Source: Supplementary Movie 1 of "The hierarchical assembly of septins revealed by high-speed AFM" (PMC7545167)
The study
The authors use HS-AFM on purified, recombinantly expressed budding yeast (Saccharomyces cerevisiae) septins to examine how they assemble on surfaces, and how salt, pH, protein concentration and surface affect this. The basic unit, the rod, is a hetero-octamer about 32 nm long (Cdc11-Cdc12-Cdc3-Cdc10-Cdc10-Cdc3-Cdc12-Cdc11).

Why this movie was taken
It belongs to the first tests of different supports for HS-AFM. Septins were deposited on a hydrophobic surface (epoxy or silicon). The matching still figure used 100 nM septin incubated for 10 min on epoxy with 600 mM KCl; that the movie has exactly these conditions is likely but not stated. There are no cells and no fluorescent labels: it is a single-panel topography image in liquid, where colour should report height (dark low, bright high). The image is built up line by line, so horizontal streaks can come from scanning. No clock or scale bar is visible in the frames seen; frame interval and scan size are not given.

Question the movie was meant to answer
What do septins look like on a hydrophobic surface, do they assemble there, and how much structural detail can be seen?

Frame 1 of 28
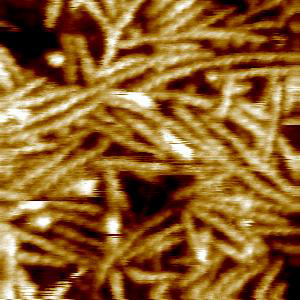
Purified yeast septins have adsorbed as a crowded layer of rod-like particles, many lying side by side in small, differently oriented patches, with bare support showing as low gaps between them. The building block is a 32 nm hetero-octamer with Cdc11 at both ends. From other work, high salt keeps octamers apart in solution, while low salt lets Cdc11 ends join into filaments that can pair; in cells, septins assemble on the inner plasma membrane, forming scaffolds and diffusion barriers at the bud neck. Here there is no membrane, so the experiment asks what a hydrophobic surface alone does to them.

Adsorption is already advanced in this first frame. Many particles are short with visible ends, as expected of single rods or short chains, but a few ridges run much farther, including a gently curved one. These could be end-to-end polymers or rods that merely line up; without a scale bar or resolved junctions, I cannot tell. The mixed orientations suggest that rods stuck where they landed, with neighbours aligning mainly through crowding or lateral contact. Tall spots are probably overlying septins or aggregates. Streaked and abruptly cut edges may mark loosely held protein moving under the tip, so mobility must be judged from later frames.

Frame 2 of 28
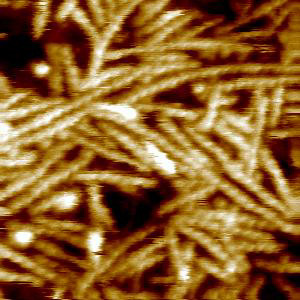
The septin layer behaves as a fixed mat over this interval. The same forks, parallel bundles, long curved ridge and most of the tall particles return with the same neighbours, and the common displacement is drift of the scanned area, not septin migration. Rods that diffused or rotated freely would have scrambled these contacts, so most septins are held firmly, probably by hydrophobic adsorption and crowding together. I see no clear rod addition or filament growth.

A few contacts look weaker. Beside the large triangular gap, protein at one end of the bordering rod was streaky and cut off abruptly before; it is now missing, leaving a distinct rod end and a wider gap. A tall, sharply cut feature among the rods to the left of that gap is also gone. Both losses fit loosely attached septin detaching or being pushed away by the tip, as suspected earlier, though a single scan cannot separate these from brief tracking errors.

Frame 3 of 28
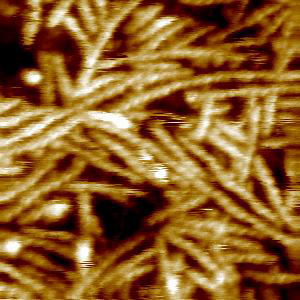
Most of the septin mat stays locked in place, but a few weakly held members are now coming loose. The tall, elongated particle above the triangular gap, continuous a frame ago, is reduced to two separate high spots with its middle missing. The rods beneath it keep their course, so it was probably an overlying rod or small aggregate, held by protein contacts rather than by the support, now breaking up or shifting. A short rod tucked under the long curved ridge has given way largely to streaks, as expected if it moved or detached while the tip crossed it. The free end of the rod along the gap's upper edge is also thinner and streaky, though most of its length remains.

Neighbours packed side by side barely change, which suggests that lateral contact and wide adhesion stabilise rods while ends and top-layer protein stay vulnerable. Tip force may well drive these losses. I see no convincing filament growth, and the open gap has not been filled.

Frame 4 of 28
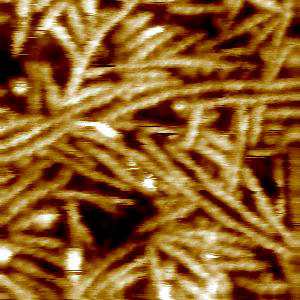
The septin mat is holding rather than unravelling: apart from the shared drift, the bundles, forks and long curved ridge keep their neighbours, and the triangular gap stays open. The rod end along the gap's upper edge is still streaky but no shorter, and a streaked remnant persists under the curved ridge. My last note therefore leaned too far toward progressive loosening; these look more like tethered ends that wobble or are deflected by the tip while the rest of the rod stays anchored.

On the gap's left side, the upright rod and the bulge on its flank again read as one slanting ridge toward the gap, the outline they had in frame 2. The bulge that stood apart in frame 3 was therefore probably a brief deflection or uneven tip tracking, not a rod taking a new course. Of the two tall remnants above the gap, the upper is now fainter while the lower persists, consistent with weak hold on overlying protein. I see no end-to-end joining or new rods in the gap.

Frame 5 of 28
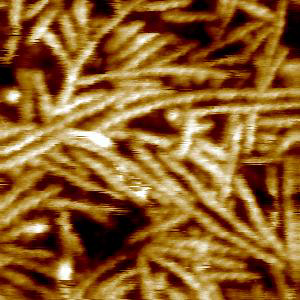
The septin mat is still anchored, with small adjustments confined to rod ends and poorly supported pieces. Up and to the left of the triangular gap, one rod's end curved up to touch the bundle above it, separating two hollows. Now that end is blunt, lies straighter and stands clear, so the hollows have merged. The rest of the rod keeps its place, so it probably lost one end contact and pivoted slightly, perhaps nudged by the tip.

The short rod under the long curved ridge, reduced to streaks before, is again nearly continuous. This corrects my frame 3 suggestion that it might have detached: it more likely stayed tethered and moved or was poorly tracked. The slanted segment left of the gap keeps the course it also had in frame 2, so nothing has resettled there.

The overlying protein above the gap remains ragged and streaky, while the gap itself gains no rods. I still see local rearrangement, not filament growth.

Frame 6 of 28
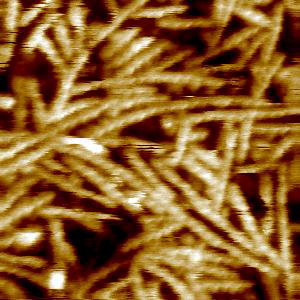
The septin mat keeps its architecture, and the changes again fall at weakly held ends. The rod along the gap's upper edge, frayed before, now resolves as a continuous, tapering rod almost to its tip. A rod losing subunits would not recover like this, so its end was probably wobbling or being deflected while the rest stayed anchored. The short rod under the long curved ridge does the opposite: nearly continuous a frame ago, its far half is streaks again. This switching supports a tethered rod with a loose end, although tip contact could drive it.

A possible new change lies farther along the curved ridge. Beyond the steep rod that meets it, the ridge is interrupted and a dark hollow is clearer. If this lasts, one segment may have shifted or detached, meaning the ridge can come apart piecewise; one scan cannot exclude a tracking error. The triangular gap remains unfilled, and no rods clearly join end to end.

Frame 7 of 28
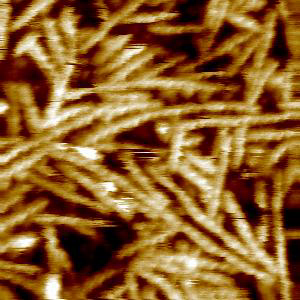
A short septin rod that bridged two upright rods, to the right of the fan of converging rods, has lost its hold. In the last frame it was a continuous crosspiece with an abruptly cut lower edge. Now only a few streaks remain, and the hollows above and below it nearly merge. It probably touched its neighbours mainly near its ends, with little lateral support, so the tip may have dislodged it during the previous scan. It could still be tethered, as the short rod under the long curved ridge proved to be. The close-packed converging rods beside it kept their contacts, again pointing to lateral packing as the stabiliser.

The overlying protein above the triangular gap has switched: the upper remnant is tall again and the lower is streaky. The upper one's earlier fading was therefore not a loss. The break in the curved ridge is still there, which makes a pure tracking error less likely. No rods have filled the open gaps.

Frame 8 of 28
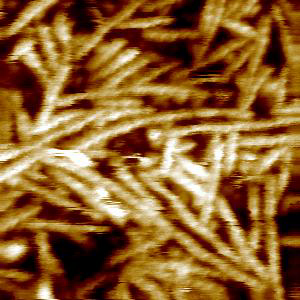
Weakly held septin rods are still shifting inside a mat that otherwise keeps its contacts. To the right of the fan of converging rods, a short upright rod that was two ragged pieces now runs almost unbroken beside its taller neighbour. More likely a loose rod settled, or was tracked better, than two octamers joined; the remaining notch crosses the neighbour too, so it is probably a scan-line step. Nearby, a slanting rod that seemed to hook now runs straight to meet a steeper one; its end lay in the smeared margin of the scan before, so this is the rod coming fully into view, not a septin bending or pivoting. The lost crosspiece has not clearly returned: only its stub and some streaks are there.

The short rod under the long curved ridge has lost most of its streaky far half, leaving a compact high spot near the upright rod, perhaps its displaced end. Above the ridge, another rod end has given way to a hollow with streaky residue. These losses may reverse, as others did: the lower overlying remnant is tall again.

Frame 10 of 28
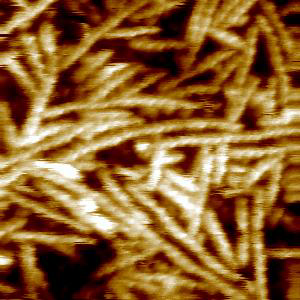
Several loosely held septin rods have regained their contacts, while one rod in the fan appears to have lost its far end. The rod end above the curved ridge, last a hollow with streaky residue, is a continuous rod again, and a short ridge has re-formed beneath the curved ridge where only streaks lay. Below the tall overlying protein, a broken, ragged rod now runs almost straight toward the triangular gap and held that shape over successive scans. Recovery in the original places favours tethered rods settling back over new octamers binding, although steadier tip tracking would look similar.

At the fan's convergence, the rod nearest the short upright one used to run into its neighbours; it now ends bluntly, with a low space beyond. This came late in the interval, so a terminal segment may have detached or been displaced by the tip. A break at an octamer end junction is possible, but subunits are not resolved. The rest of the mat holds, and the triangular gap stays empty.

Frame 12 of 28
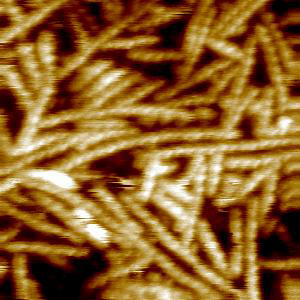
The septin mat keeps its anchored contacts while two weakly held pieces beneath the long curved ridge give way in turn. The short ridge there first reverts to streaks, which persist, so the recovery I described in the last note was only temporary settling. The compact tall particle beside the upright rod, steadily present since the first frame, survives that step, but in the latest scan only low protein remains at its site. It was probably a small aggregate or overlying piece on a tiny contact area, so it could detach or be pushed aside by the tip. Unlike the flickering short ridge it gave no streaky warning; earlier reversals mean a return is possible.

Above the curved ridge, the streaky material at a rod's tip, present from the start, resolves into a compact knob, set slightly apart from the rod. A loose terminal piece has probably come to rest, though steadier tracking could do the same, and nothing shows that a new octamer bound.

The side-by-side bundles hold their neighbours and the triangular gap stays open, again without convincing filament growth.

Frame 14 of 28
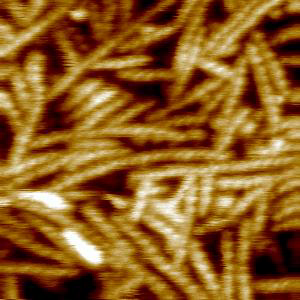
The overlying septin particle above the triangular gap has recovered its full length: two tall pieces with a streaky break become one nearly continuous particle and then a smooth one, in the original place. This corrects my frame 3 reading of it breaking up. It was more likely one rod or small bundle, loosely held on top and wobbling or deflected by the tip, that has now settled. The short ridge beneath the curved ridge is also gathering from streaks into a compact piece. The tall particle beside the upright rod is different: its site stays low in both new scans, so it has probably left or been moved away. The knob above the ridge now abuts its rod, though such contact need not mean Cdc11–Cdc11 joining.

To the right of the curved ridge's far end, a poorly packed cluster loses protein too. Its short upright rod first becomes a tall lump, then is gone, leaving a knob beside the slanting rod and low, smeared protein. Displacement or partial detachment, probably tip-assisted, fits best. Side-by-side bundles keep their contacts.

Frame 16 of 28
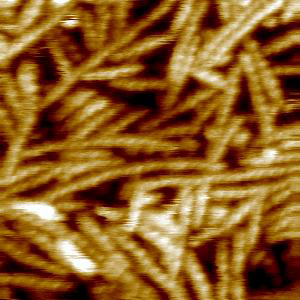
Loosely held septins are trading contacts while the side-by-side bundles around them hold. Just below the ridge running along the curved ridge's underside, a slanting strut links an upright rod to a tall clump. Its upper end creeps lower and then frays into streaks, so the hollow above the clump widens, but its lower part still spans to the upright rod. The neighbouring rods in the clump blur in the latest scan into a tall, ragged mass. One end of the strut has probably loosened while the rest stays attached, though poorer tracking over tall protein could look similar.

Beside the steep rod pair, the crosspiece that let go in frame 7 is spanning again: only streaks reach its far side at first, then in the latest scan a continuous, more slanting rod crosses almost to the steep rod. Its stub never left, so a tethered rod swinging back is likelier than a new octamer binding.

The overlying particle near the triangular gap stays whole but is streaky again, so my last note called it settled too early. The piece beneath the curved ridge also frays without leaving, the knob beside the slanting rod persists, and no filament growth is evident.

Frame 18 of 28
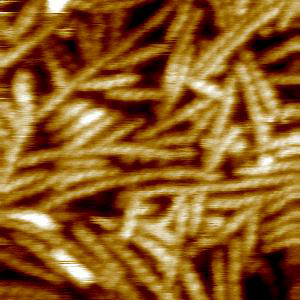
The poorly packed cluster below the curved ridge is regaining its order. The tall, ragged mass opens first into a fork, then into distinct rods with a shallow groove between them. The slanting strut is smooth again along the lower edge of the hollow and still reaches the upright rod, as expected of a piece that had loosened at one end without detaching. Settling back on neighbouring septins would sharpen the outlines, though better tip tracking over tall protein may contribute.

Farther right, the crosspiece beside the steep rod pair is again only partly held. The part nearest its stub remains a short, continuous ridge in both scans, while the far tip that had reached across turns to streaks and is then faint. The rod therefore seems firmly attached at one end and only weakly at the other, whether heat or the tip frees it.

The overlying particle near the triangular gap remains streaky without leaving, while the curved ridge and side-by-side bundles keep their neighbours. Anchored septins still outnumber mobile ones, with no clear end-to-end growth.

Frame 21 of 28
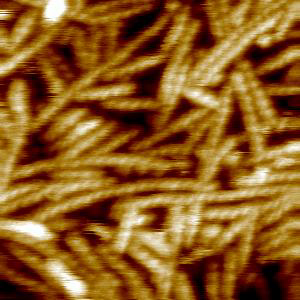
The septin mat is in a near-steady state: anchored bundles keep their neighbours while the same weakly held pieces switch between positions. In the loose cluster below the curved ridge, the arm of the strut reaching the upright rod is lost again, and the rods below merge into a tall, broad mass with an abruptly cut upper edge. The order I described last time was therefore temporary, as expected of a tethered piece with a weak contact, whether heat or the tip moves it.

The long rod running above the curved ridge has a streaky right end again, as it did before the knob there came to rest around frame 12. Its shaft stays put, so only the tip has loosened. The knob beside the slanting rod turns lower and ragged in the latest scan, too recent to call a loss. A small knob under the upper-right bundle, already there before, merely varies in height.

The large gaps remain open and no rods lengthen, so neither net adsorption nor polymerisation is evident here.

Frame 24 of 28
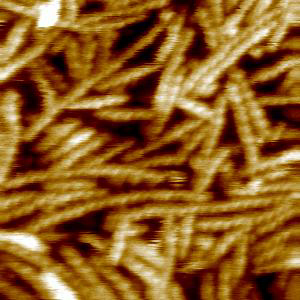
The septin mat remains anchored, and only weakly held pieces change state. The packed, slanting rods above the long ridges keep their order and spacing throughout, as expected if each has support contact and neighbours on its flanks. Their sharper grooves in the latest scan probably reflect better tip tracking rather than new packing.

Near where the parallel bundle on the right begins, a tall, elongated particle looks smaller early on, but the ridges beside it dim in the same scan and its tail is back in the next. This is a change in the height display, not septin loss.

Other sites keep flickering. The loose end of the long rod above the curved ridge is streaky, steadies, then streaks again, confirming that its shaft is anchored. The short piece beneath the curved ridge frays and re-forms. The knob beside the slanting rod brightens briefly, then smears, so its loss remains unproven. No gap fills and no rod lengthens.

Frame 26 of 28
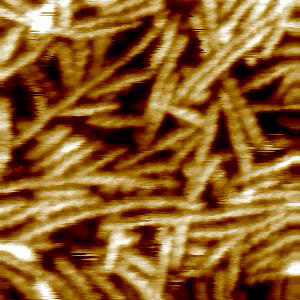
A branch that joined the long diagonal septin rod on the left, making a Y, has come loose. Its curved upper arm turns into scattered streaks in one scan and stays missing in the next, leaving a ragged stub at the junction and a wider hollow. The diagonal rod itself is unbroken, so the arm was probably a separate rod touching it rather than a true filament branch. With open support on one side it lacked flanking neighbours; the tip may have pushed it aside, and it could still be tethered.

The strut in the loose cluster goes too. A thin remnant still edges the hollow in the first scan; in the second its site is almost empty, with a few streaks, and the hollow reaches down to the slanting rods. These rods now stand apart, so the broad mass was probably the strut's protein lying over them rather than rods that had fused. Below the curved ridge's left part, a short rod beside a hollow also gives way to streaks. The loose end of the long rod above the ridge no longer streaks, so it has settled for now. Packed bundles keep their neighbours, and no rod lengthens.

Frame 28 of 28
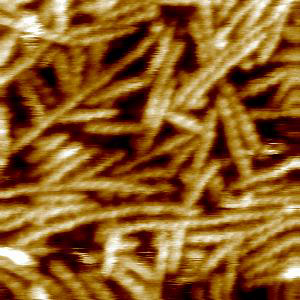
The branch I described as loose on the long diagonal rod is regaining its place: its stub first extends as a streaky arm, then becomes an almost continuous, still ragged curve meeting the diagonal rod. Recovery along its former path corrects my last note: the arm was probably still tethered and deflected, although rebinding cannot be excluded. Near the top, the frayed rod left of the large bundle also becomes continuous, and the short rod below the curved ridge partly returns as a compact, streaky piece. The strut in the loose cluster does not come back.

Overlying protein remains less secure. The tall particle at the upper left rounds up, then becomes lower and ragged in the last scan, perhaps displaced by the tip.

Over the whole movie, the hydrophobic support holds most septins as a crowded, locally aligned mat, while exposed ends and poorly packed pieces shift, often reversibly. Individual rods are clear, and several carry evenly spaced beads, a little more than a rod's width apart, that keep their places from scan to scan. These are probably septin subunits or pairs of them, but no bead can be named and no Cdc11 junction identified. No filament growth is evident.

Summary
Purified septins adsorb to the hydrophobic support as a crowded layer of rods. The layer is already formed in frame 1, so its assembly was not recorded. Rods packed side by side form small, differently oriented patches, and a few ridges run much farther. Across frames 1–28 most rods keep their neighbours while the scanned area drifts. Broad adhesion and lateral contacts probably hold them.

Poorly packed pieces and free ends behave differently. The rod end beside the triangular gap frays in frames 3–5 and is steadier in frame 6. A crosspiece beside the steep rods lets go in frame 7, spans again in frame 16 and frays afterwards. A branch on the diagonal rod is lost by frame 26 and largely returns by frame 28. Such reversals suggest tethering, with heat or the tip driving the motion. Some losses last: the curved ridge breaks in frame 6, a rod in the fan is shorter from frame 10 until it leaves view, a tall particle under the ridge is gone from frame 12, and an upright rod in the cluster past the ridge from frame 14. A strut that frays in frame 16 and loses its arm by frame 21 leaves its site nearly empty in frames 26–28. I saw no clear filament growth. Real times are unavailable because the frame interval is not given.

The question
The movie answers this partly. It clearly shows that septins bind a hydrophobic surface densely, as rods in locally aligned patches (frames 1, 10, 18 and 28). They do not visibly assemble further: no rod clearly lengthens, and the triangular gap stays empty while in view. The long ridges were there before imaging. Their regular bead pattern favours end-to-end order, but rods lying in line are not excluded.

Single rods, their ends and the grooves between neighbours are resolved, best in frames 10, 18 and 28. Beads are also resolved along several rods, a little more than a rod's width apart and fixed in place over many scans. Which septin each bead is, and where Cdc11–Cdc11 junctions lie, cannot be assigned. Rod length cannot be checked against 32 nm without a scale, and salt effects cannot be judged from this movie alone.

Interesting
First, the long curved ridge loses continuity just past the steep rod that meets it. It runs past that rod in frame 5, is interrupted in frame 6 and still stops there in frame 28, with another ridge beginning about two bead spacings farther on. This could be a break at an octamer junction, or the displaced end of one of two abutting rods. The lasting break is fairly certain, its cause is not; the ridge beyond lay in the smeared scan margin before the break. Calibrated lengths, varied tip force and end-interaction mutants of Cdc11 would help.

Second, the bead pattern on five of seven long rods tested repeats best at every four beads, seldom seen along random lines across the mat. If four beads make one octamer, each bead would be a pair of septins and the long ridges would be chains of rods; if each bead is one septin, the repeat is half an octamer. The beads are fairly certain, the four-bead repeat less so, and its meaning is a guess. A scale bar, or a tag on Cdc10 or Cdc11, would decide.

Third, flanked rods persist while exposed pieces flicker, suggesting that lateral contact stabilises adsorbed septins. I am moderately sure, since exposed pieces may also be easier for the tip to push. Tracking persistence against neighbour number, at several forces and scan rates, would separate these.

